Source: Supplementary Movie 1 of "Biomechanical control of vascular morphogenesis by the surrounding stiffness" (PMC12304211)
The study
The authors culture human umbilical vein endothelial cells (HUVECs) in a microfluidic device, where the cells are seeded against a fibrin-collagen gel and can enter it in three dimensions. They ask how elongation of vessel branches and development of the lumen (the hollow inside a branch) relate to each other, and how the physical surroundings and pericytes influence both.

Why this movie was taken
It is part of the basic description of the assay, with endothelial cells and no added pericytes; human lung fibroblasts sit in a separate channel of the device. It is one panel of transmitted-light differential interference contrast (DIC) images in grey, with no fluorescent marker. Images were taken every 15 min; elapsed time (hr:min) is printed at the upper left and reads 99:15 in the last frame. What time zero corresponds to is not stated. No scale bar is visible in the frames supplied. The file opens with a title card.

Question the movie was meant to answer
How do the endothelial cells and any structures they form in the gel change in arrangement, length, width and internal appearance over time?

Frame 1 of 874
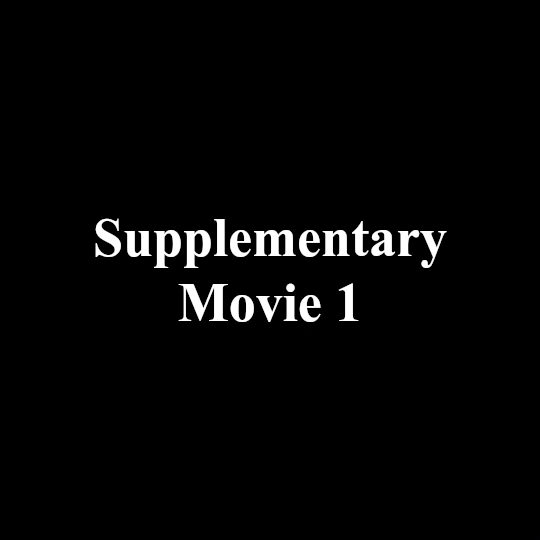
Human umbilical vein endothelial cells are the actors here: lining cells that, placed against a fibrin-collagen gel, can leave their sheet and rebuild themselves into branches. In other sprouting systems, VEGF selects leading tip cells, which extend protrusions, pull on the matrix through integrins and cut a path with membrane-bound proteases such as MT1-MMP. Cells behind them follow, stay joined through VE-cadherin and add length by migrating forward and dividing. A hollow then opens when the cells set up an apical face, push their membranes apart or fuse vacuoles, and fluid pressure may widen it. Lung fibroblasts in a separate channel probably supply diffusible growth factors and matrix-modifying proteins that favour this. No pericytes were added, so nothing of that kind should brace or restrain the branches.

The movie asks how elongation and lumen opening relate in time: whether branches lengthen as thin cords and hollow later, or do both together. With DIC, a lumen must be inferred from paired wall edges and a smooth interior, since no marker labels junctions or polarity.

This frame is only the title card, so it shows no cells; the starting state of the endothelium and gel remains unknown.

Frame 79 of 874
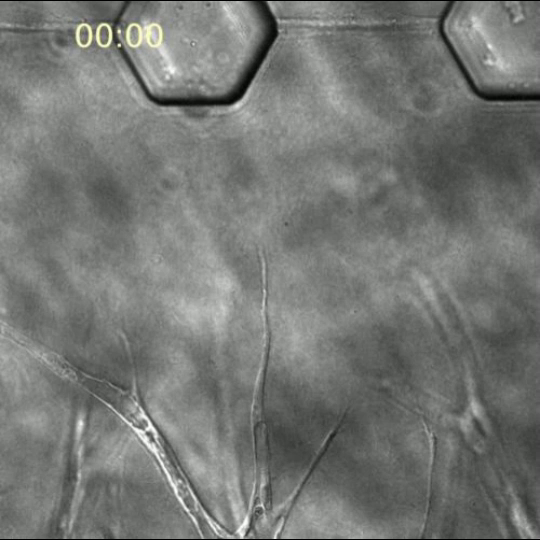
At the clock's zero the endothelial cells have already invaded the gel and are at several stages of branch building, so this is not the onset of sprouting. Branches enter from the lower edge, probably from the parent endothelium out of view, and most point toward the row of posts across still unoccupied gel. The central sprout bears most directly on the question: its leading part is a long, thin process, while nearer its base two smooth edges enclose a clear space with a rounded front end. That is probably a lumen ending blindly behind a solid tip, which would mean hollowing begins before elongation is finished; a large vacuole within one cell could look similar. The thicker branch to its left has paired walls, a textured interior and a thin side process at its bend, perhaps a new sprout. Other branches lie out of focus, at different depths in the gel. Growth rates cannot be judged yet.

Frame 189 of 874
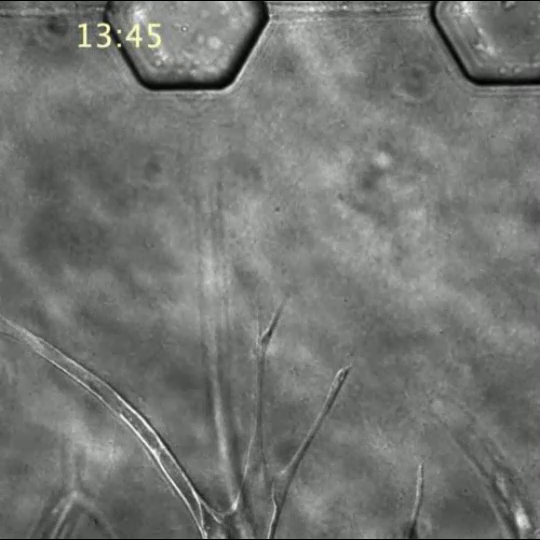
The endothelial branches spend the first hours pulling back, then recover unevenly, so elongation here is reversible. The central sprout has shortened by 02:15 and is barely visible by 04:45; it is visible again by 09:30 and extends with a forked tip by 13:00. The thin, short sprout near the far-right branch and that large out-of-focus branch itself also shorten and partly regrow. This near-synchrony suggests a shared disturbance, perhaps a medium change or the move to the microscope, weakening adhesion or tip protrusion, though focus may exaggerate the losses.

The central sprout's rounded clear space has not persisted, which weakens my reading of it as an established lumen: it was either a vacuole or an early hollow that collapsed.

At the base, a web of cell edge links the left branch to the central sprout by about 02:00 and rounds into a concave arc by 09:45. These neighbours probably share an endothelial base, though overlap in depth is possible.

The thick left branch loses its side process, and its textured interior clears into a smooth space between parallel walls, probably a continuous lumen as cells spread against the wall. Meanwhile, the deeper branch beside the central sprout advances well toward the posts, and the right sprout, which leans away from the central one, gains little.

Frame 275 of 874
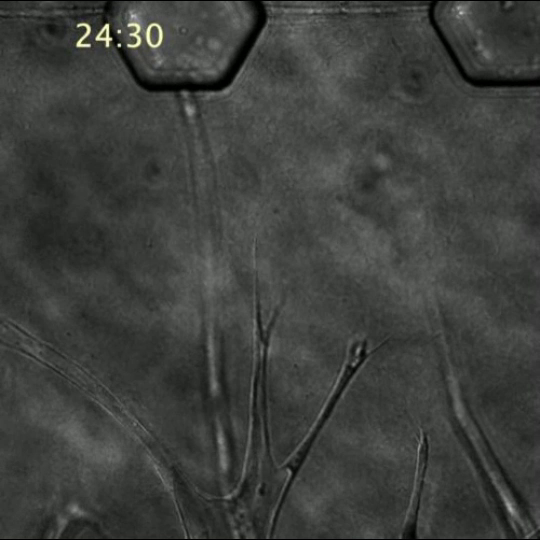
The endothelial branches are now elongating, and in places a wider, two-walled trunk follows closely behind the leading tip. The deeper branch shows this best: a narrow leading process is nearing the post at 17:15 and appears to reach it by 19:15, and by 20:45 two parallel walls extend almost to the same point. That suggests follower cells move up and hollowing trails the tip by only an hour or two, although defocus could mimic paired walls. Its visible advance then stops, probably because the post blocks it.

The central sprout broadens at its base into a funnel between two edges, perhaps a renewed lumen, while one arm of its fork lengthens well beyond the other. In other sprouts, such uneven growth reflects competition between protrusions.

The sprout to its right gains less length; its tip swells around rounded, vacuole-like inclusions and sends out a thin process toward the large far-right branch, which also advances. Contact between them is not established.

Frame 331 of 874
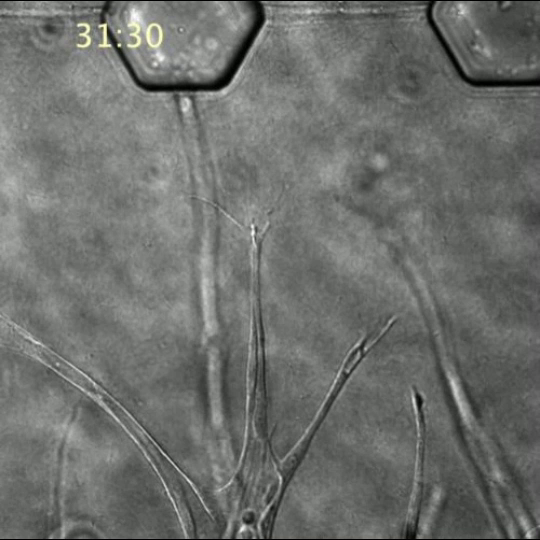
The endothelial branches keep elongating, and the central sprout settles its fork: the longer arm becomes the branch while the shorter one is lost. The fork persists until about 28:00; by 29:15 the thicker stalk reaches nearly to where the long arm's thin tip had been. This suggests the tip first lays a narrow path, then cell body and followers move in, so leading length changed little while the trunk behind caught up. The tip then sends out fine processes in several directions, one crossing the deeper branch in projection. Their different focus argues against contact.

Behind the tips, the left branch's walls diverge at its base and the central funnel broadens, consistent with continued hollowing, although its interior still holds rounded, textured material. The right sprout's rounded inclusions give way to an elongated clear space, perhaps merged vacuoles. The deeper branch stays two-walled and stalled at the post. The far-right branch advances, curving inward, the short sprout lengthens, and a new thin sprout appears at the far left.

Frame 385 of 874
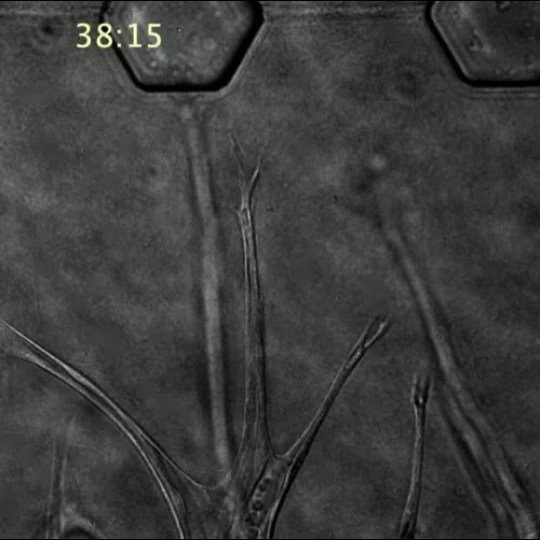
The endothelial branches now gain more in trunk width and probing than in length. The central sprout's stalk advances only modestly by 38:15, but its paired walls stand farther apart almost to the tip, consistent with followers moving up and perhaps a narrow lumen behind them. Its fine processes appear and vanish every hour or so, so the tip is still sampling the gel without committing quickly.

At the base, the smooth, concave edges that already linked the left branch, central sprout and right sprout persist and stay in nearly the same place, so the cells are holding a shared endothelial trunk without yet enlarging it, though overlap in depth remains possible. A row of rounded inclusions appears there by 37:15, along the path into the right sprout: vacuoles that might feed a lumen, or cells or debris inside one.

The deeper branch is stalled but active: the round body at its tip disappears by 36:00, then its end splays near the post, perhaps spreading against it. The right sprout briefly extends, then withdraws for no net gain; the short and far-right branches advance slightly.

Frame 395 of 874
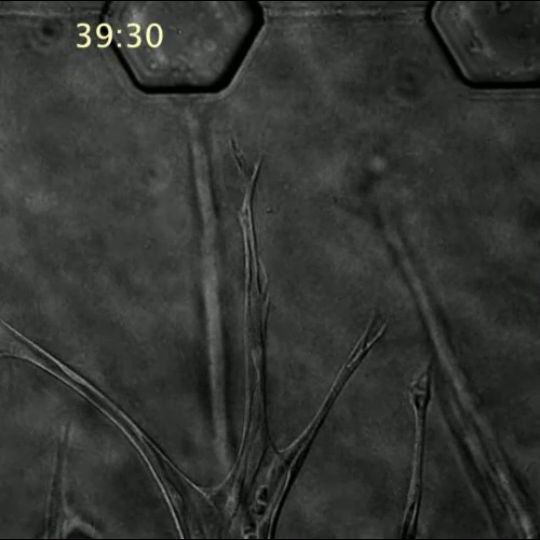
The central sprout gains no clear length in these 75 minutes, but its stalk is being remodelled behind the tip. A small step appears on one side about halfway up by 38:45 and by 39:00 becomes two short, forward-pointing ends; the lower one briefly splays from the stalk, then lies close to it by 39:30. These are probably the leading edges of follower cells climbing along the cells ahead, as happens when cells change order in other sprouts (PMC6594931). A new side branch is the alternative, and the brief splay keeps it open. At the tip, one fine process thickens while the other holds its place, so neither has taken over.

In the shared base, the row of rounded inclusions breaks up into fewer bodies, some nearer the parent endothelium. Such quick rearrangement fits merging vacuoles or loose bodies moving within a hollow, and does not settle which.

The short sprout reshapes its tip into a broader head with a pointed process, and the right sprout keeps its forked end, both without clear net advance. The deeper and far-right branches remain stalled.

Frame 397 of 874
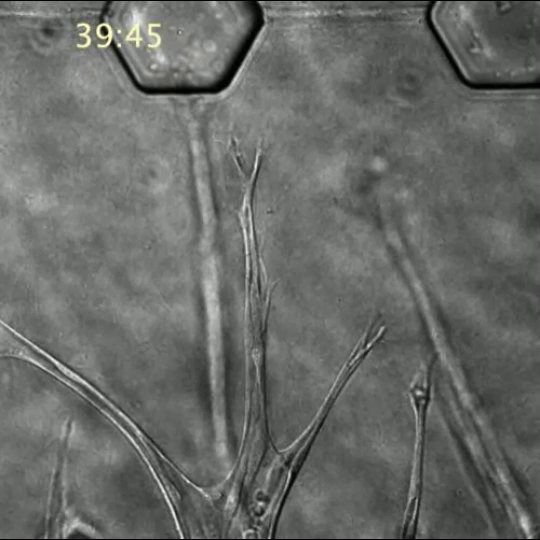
The endothelial branches hold their layout over these 15 minutes, with activity confined to their protrusions. On the central sprout, the lower of the two side points lengthens slightly and its fine end now angles away from the stalk into the gel. This makes my reading of a follower cell climbing along the stalk less secure: a cell on the stalk is probably probing sideways, which could begin a side branch or simply be withdrawn. At the tip, both processes persist, the right one reaching a little further and the left ending in finer extensions, so the leading cell still has not settled on one direction.

The rounded bodies in the shared base shift slightly, without visible widening of the trunk. The deeper branch remains at the post; its paler interior is not evidence of lumen clearing, because the whole field brightens with the illumination, which also makes fine processes easier to see.

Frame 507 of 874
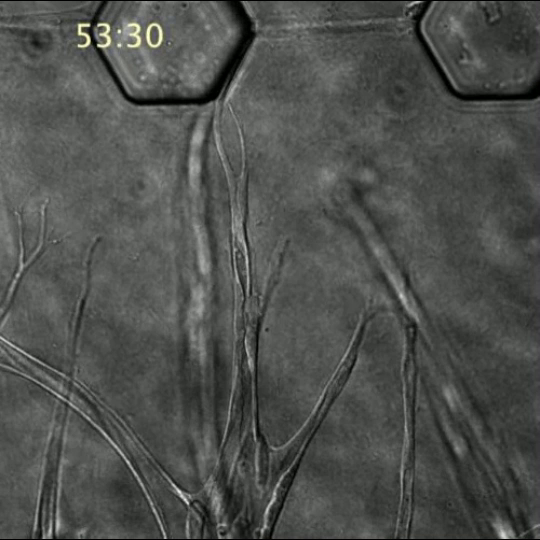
The endothelial branches shift from probing to committing, and sprouts begin to meet. The central sprout's left process reaches the corner of the post by 44:15, then thickens and runs along its side by about 50:00, as if the hard surface offers adhesion and guidance. The right process survives too, and by 53:30 bends in to meet it, enclosing a lens-shaped space. This is probably a loop around a strip of gel rather than a lumen, because each side is a separate process. Narrow clear slots within the stalk are better lumen candidates, still discontinuous.

The side point seen earlier lengthens, partly withdraws around 44:00, and regrows into a side branch, so my follower-cell reading was wrong.

The right sprout makes two separate attempts on its neighbours. From 44:45 to 47:45 one arm of its fork reaches past the short sprout and across the far-right branch in projection, but it shortens and is almost gone by 51:45. The other arm then sends out a fine process that spans to the short sprout as a thin arch by about 52:45. This is probably early anastomosis, though depth overlap remains possible. The short sprout has lengthened, its swollen head gone.

The far-left sprout elongates strongly while remaining thin ahead of a wider two-edged base, and a forked tip enters beside it. The shared base loses its most distinct rounded bodies without becoming clearly hollow.

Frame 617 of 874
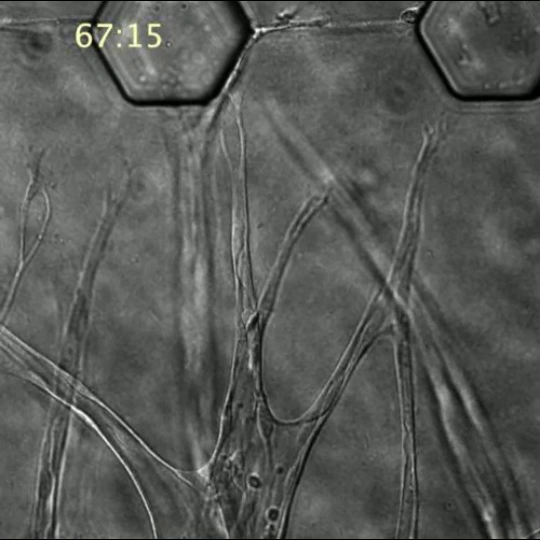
The endothelial branches now elongate and thicken together, and meeting a neighbour does not end growth. The right and short sprouts' thin arch becomes a thicker junction, strengthening the case for anastomosis. Fine processes rise from it as early as 54:30, and by 65:00 a two-walled branch extends from it toward the second post. The central side branch follows the same pattern: a thin process becomes a two-walled branch reaching the far-right branch in projection, though their different focus leaves contact unproven. Followers probably move up quickly behind the tips, but paired walls alone do not prove a lumen. The far-right branch itself ends its long stall and, from about 56:00, advances toward the first post.

The deeper branch bends along the post's side by about 56:00 and is clearly forked there by 62:15; the post deflects this branch rather than blocking it, as I had suggested. Endothelial processes pass the post's corner by 58:45 and then follow the straight line between the posts. That line has been there since the clock's zero, before any cell arrived, so it is probably the far edge of the gel serving as a track. At the far left, two prongs converge into another loop.

The shared trunk broadens as its concave edges move forward. Distinct rounded bodies reappear inside, so hollowing there remains likely but unproven.

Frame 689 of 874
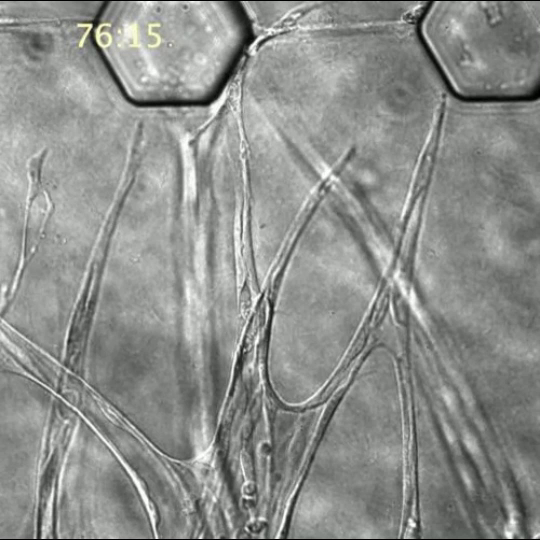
The endothelial network is now redistributing its growth, with some branches advancing as others thin. The central side branch passes the far-right branch in projection between about 71:45 and 74:45 and keeps going, which favours crossing at different depths over contact. Its walls become continuous with the trunk, while the original central stalk narrows and turns granular at its base from about 73:15. Followers are probably being routed into the newer branch; whether the old stalk is being pruned or only drawn thin is unclear.

The branch from the right-hand anastomosis reaches the second post by about 71:45 and then gains little. A left-hand sprout nears the first post by 73:15, then stalls or slips back slightly. The far-left loop makes no headway, and one arm becomes beaded, perhaps withdrawing.

In the left branch, spindle-shaped outlines appear between smooth, well-separated walls, probably flattened cells or nuclei on a thin wall, which strengthens the case for a lumen. The shared trunk gains lengthwise lines but keeps its mobile rounded bodies, so its hollowing remains unproven.

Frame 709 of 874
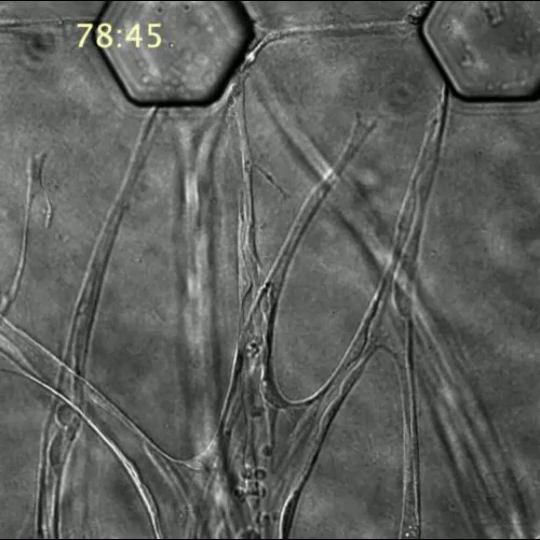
The endothelial network is still extending while it removes weak links. The left-hand sprout ends its pause and reaches the first post by about 78:15, and the central side branch lengthens past its crossing, its tip now splayed into fine processes. At the far left, the beaded arm lets go at its lower end by about 76:30 and hangs from the tip, so that loop has opened, consistent with withdrawal. Beyond the first post, a process that diverged from the gel's far edge disappears by 78:15, while another still curves round the corner and lies along that edge; cells are probably keeping the path with a surface to hold.

The old central stalk remains in place, and a fine side process emerges beside it from 76:45, looking connected to it by 77:45; this argues against imminent pruning.

In the trunk's neck, a granular cluster becomes distinct by 77:15, then drifts back toward the parent endothelium. It could be a dying or rounded cell, or debris carried within a hollow. Rounded clear spaces sharpen in the left-hand sprout just behind where it crosses the left branch, probably vacuoles or discontinuous lumen.

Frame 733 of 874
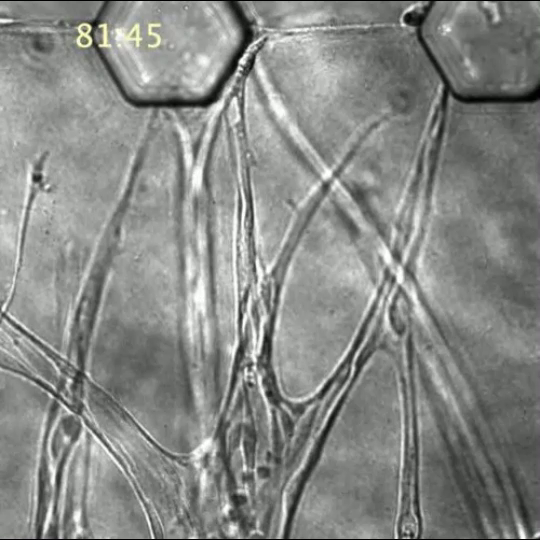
The endothelial network keeps extending one branch while cells withdraw from weaker spans. The central side branch lengthens a little toward the second post. At the far left, the freed arm shortens from about 80:30 and gathers into a compact, granular knot at the tip, as expected when a protrusion loses its anchorage and contracts.

Between the posts, the endothelial process lying along the gel's far edge loses its hold and draws back toward the first post's corner by 81:45, leaving the thin, straight edge line that was there before the cells came. The rounded body at the second post was also already present; it darkens only because the focus jumps at 80:00.

The same jump coincides with the old central stalk gaining clear paired walls, so I cannot read that as broadening, though the stalk is plainly still continuous, which argues against pruning. Its fine side process no longer reaches it by 81:45, and a short stub remains on the side branch, so the process probably broke or let go at the stalk end.

In the trunk, the granular cluster drifts back until about 79:45, then stalls, perhaps caught. Rounded bodies keep rearranging between sharper lengthwise lines, suggesting several compartments or overlapping cells rather than one proven lumen.

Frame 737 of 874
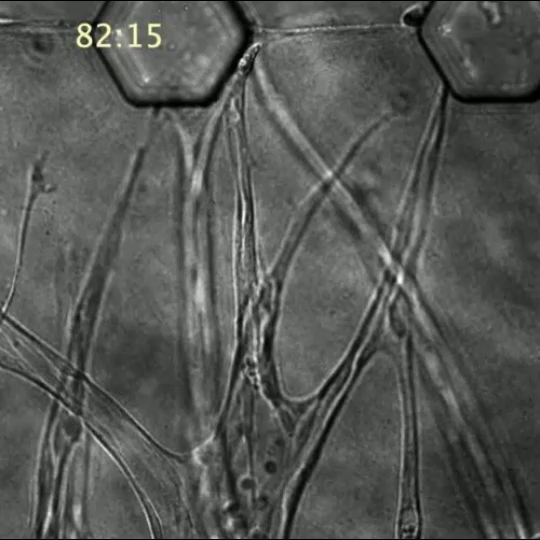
Several endothelial tips are losing their hold on the posts, so the network is now retracting faster than it extends. The left-hand sprout, which had reached the first post, has a blunt, thickened end by 82:00, with only a faint thread ahead of it. By 82:15 that thread has almost gone, leaving a small remnant at the post. The leading cell has probably pulled back under actomyosin tension as its adhesions gave way, thinning its tether. The blunting began before the field darkened, so lighting alone does not explain it.

At the post's corner, the old central stalk's granular tip pulls away from the gel's far edge and ends as a free, tapered point, the last step of the cells' withdrawal from that track. Near-simultaneous losses could reflect a shared disturbance, but that is a guess.

In the trunk's neck, granular material stretches into a beaded string along an inner strand, and fewer, more separate rounded bodies remain below it. A collapsing partition or moving debris could explain this. The central side branch gains no clear length.

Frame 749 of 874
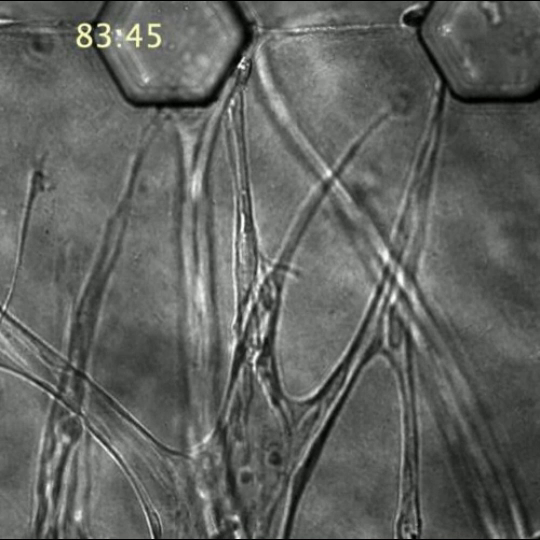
The network's end-on retraction is now uneven, and endothelial cells are starting new protrusions behind the tips. Where the old central stalk and side branch divide, a fine process appears by 83:00, arches across the side branch within half an hour and holds there. A cell at this fork is probably probing the gel, as happened before the earlier side branch formed, though it may yet be withdrawn.

The left-hand sprout's blunt end tapers again, and a faint two-edged process spans toward the first post. My account of its tether being nearly lost was therefore premature: the cell probably kept or rebuilt its hold. The old central stalk does keep retreating from the post's corner, its granular tip compacting, and the far-left knot shrinks slightly.

In the trunk, the beaded string smooths while its granules gather slightly forward, and a neighbouring straight strand turns wavy, as if slackening. That fits an inner partition being remodelled, but two rounded bodies persist and an open lumen remains unproven.

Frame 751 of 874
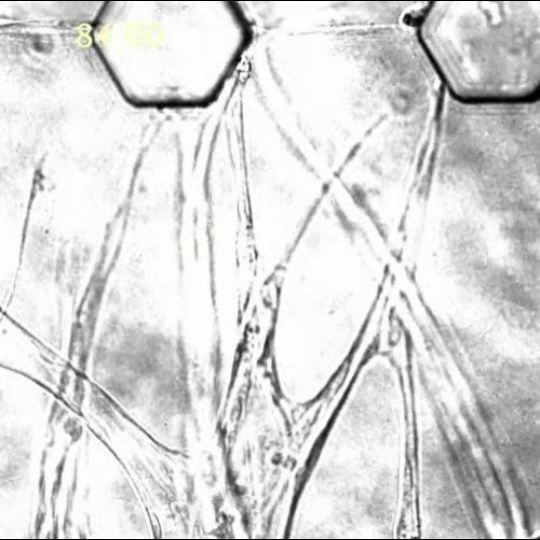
The endothelial network keeps its layout over these 15 minutes. The sudden bright, washed-out look comes from overexposure, so walls that seem to vanish or break into beads are not evidence of retraction or of lumens clearing.

Where edges remain readable, the cells are holding position. The central side branch still ends just short of the second post with no clear gain, the branch from the right-hand anastomosis stays attached there, and the left-hand sprout still spans toward the first post, which supports a kept or rebuilt hold. The old central stalk's granular tip has barely moved, so its retreat has at least slowed.

The fine process at the central fork can no longer be made out, but glare could hide something so thin, so I cannot call it withdrawn. In the trunk, two rounded bodies now appear side by side. One may have moved, as these mobile bodies have before, or a different one may have become visible; lumen opening there remains unresolved.

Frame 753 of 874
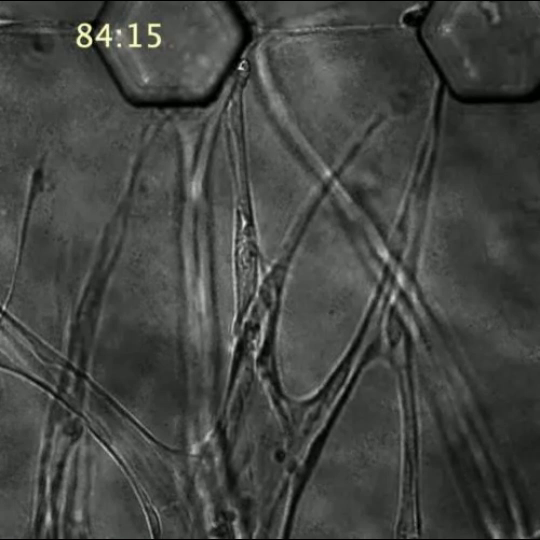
The endothelial network comes through the overexposed interval essentially intact, so the broken walls in the previous frame were glare rather than cell loss. With contrast restored, paired walls run continuously along the left branch and the deeper branch, and the left-hand sprout still reaches toward the first post. The central side branch again ends short of the second post without clear gain, and the branch from the right-hand anastomosis keeps its hold there. The old central stalk's granular tip also stays put, so its retreat has paused for now. Just above the fork, however, that stalk's interior looks coarser than before the glare and holds a bright inclusion. Its cells may be rounding or filling with vacuoles, though the change in exposure could exaggerate this.

The long, fine process arching from the central fork is still not visible, although other thin lines, including the gel's far edge between the posts, can be made out. The cell has probably withdrawn it, leaving at most a short projection, though a focus shift could hide it. Two rounded bodies persist in the trunk, one slightly displaced; this fits slow movement within or between cells, but does not show that a lumen has opened.

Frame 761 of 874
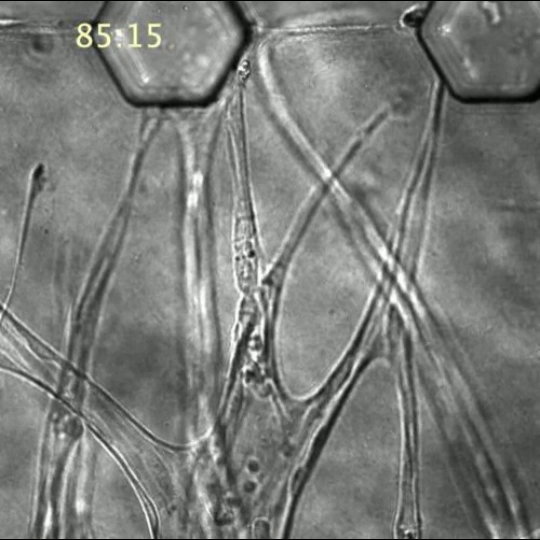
The endothelial cells are rebuilding the fork between the old central stalk and the side branch, and the old stalk looks unhealthy or contractile there. The bright diagonal strand joining the two at 84:15 breaks up by 84:45. By 85:15 the stalk is a swollen, granule-filled segment above a narrow waist, with a cluster of refractile bodies just below. This could be a cell rounding and vacuolating as it dies or pulls back, or vacuoles gathering within a stalk cell; DIC alone cannot tell. The waist revives the possibility that the old stalk is being cut off from the trunk, although it is still attached.

The side branch keeps smooth walls beside this and its tip creeps slightly toward the second post, consistent with cells favouring that route. The trunk's rounded bodies shift over half an hour, and two end up beside each other nearer the parent endothelium, showing mobility but not an open lumen. The left-hand sprout's clearer paired walls may reflect focus and brighter illumination.

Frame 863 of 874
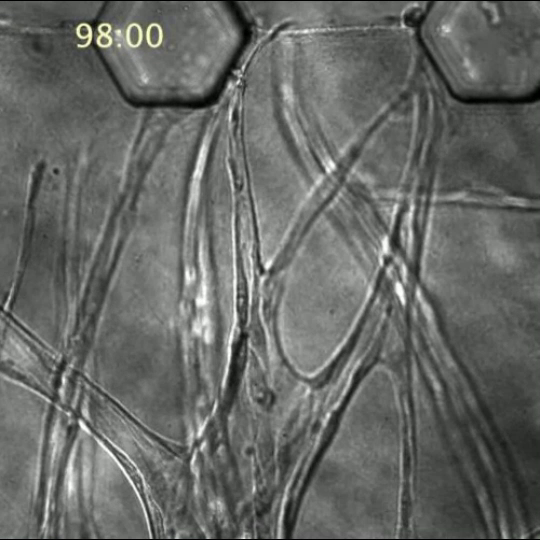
The endothelial cells repair the old central stalk instead of pruning it, so my reading of the narrow waist as a coming separation was wrong. The refractile cluster below the waist is gone by about 87:15. Another granular cluster appears in the trunk beside its concave edge by 89:45 and breaks up by about 91:45, so such material gathers and clears repeatedly. In the swollen segment, a large clear vacuole-like compartment is present at 86:45–87:45, then shrinks as the segment becomes a spindle. By 98:00 the stalk is a slender, smooth, two-walled branch continuous with the trunk, and from about 97:15 its end sends a curved process back to the gel's far edge and across it. Cells probably re-spread and moved forward; paired walls still do not prove a lumen.

The side branch reaches the second post's region by about 93:45, converging with the branch already there, though fusion is unproven. The far-right branch bends upward between the posts and reaches the gel's far edge between about 93:00 and 96:00. A new branch enters from the right by 86:15 and extends until about 93:45. The deeper branch's splayed end narrows toward the first post's side.

In the trunk, lens-shaped outlines align lengthwise at 93:45–95:45, then become indistinct: probably cells migrating along or within it, leaving hollowing unresolved.

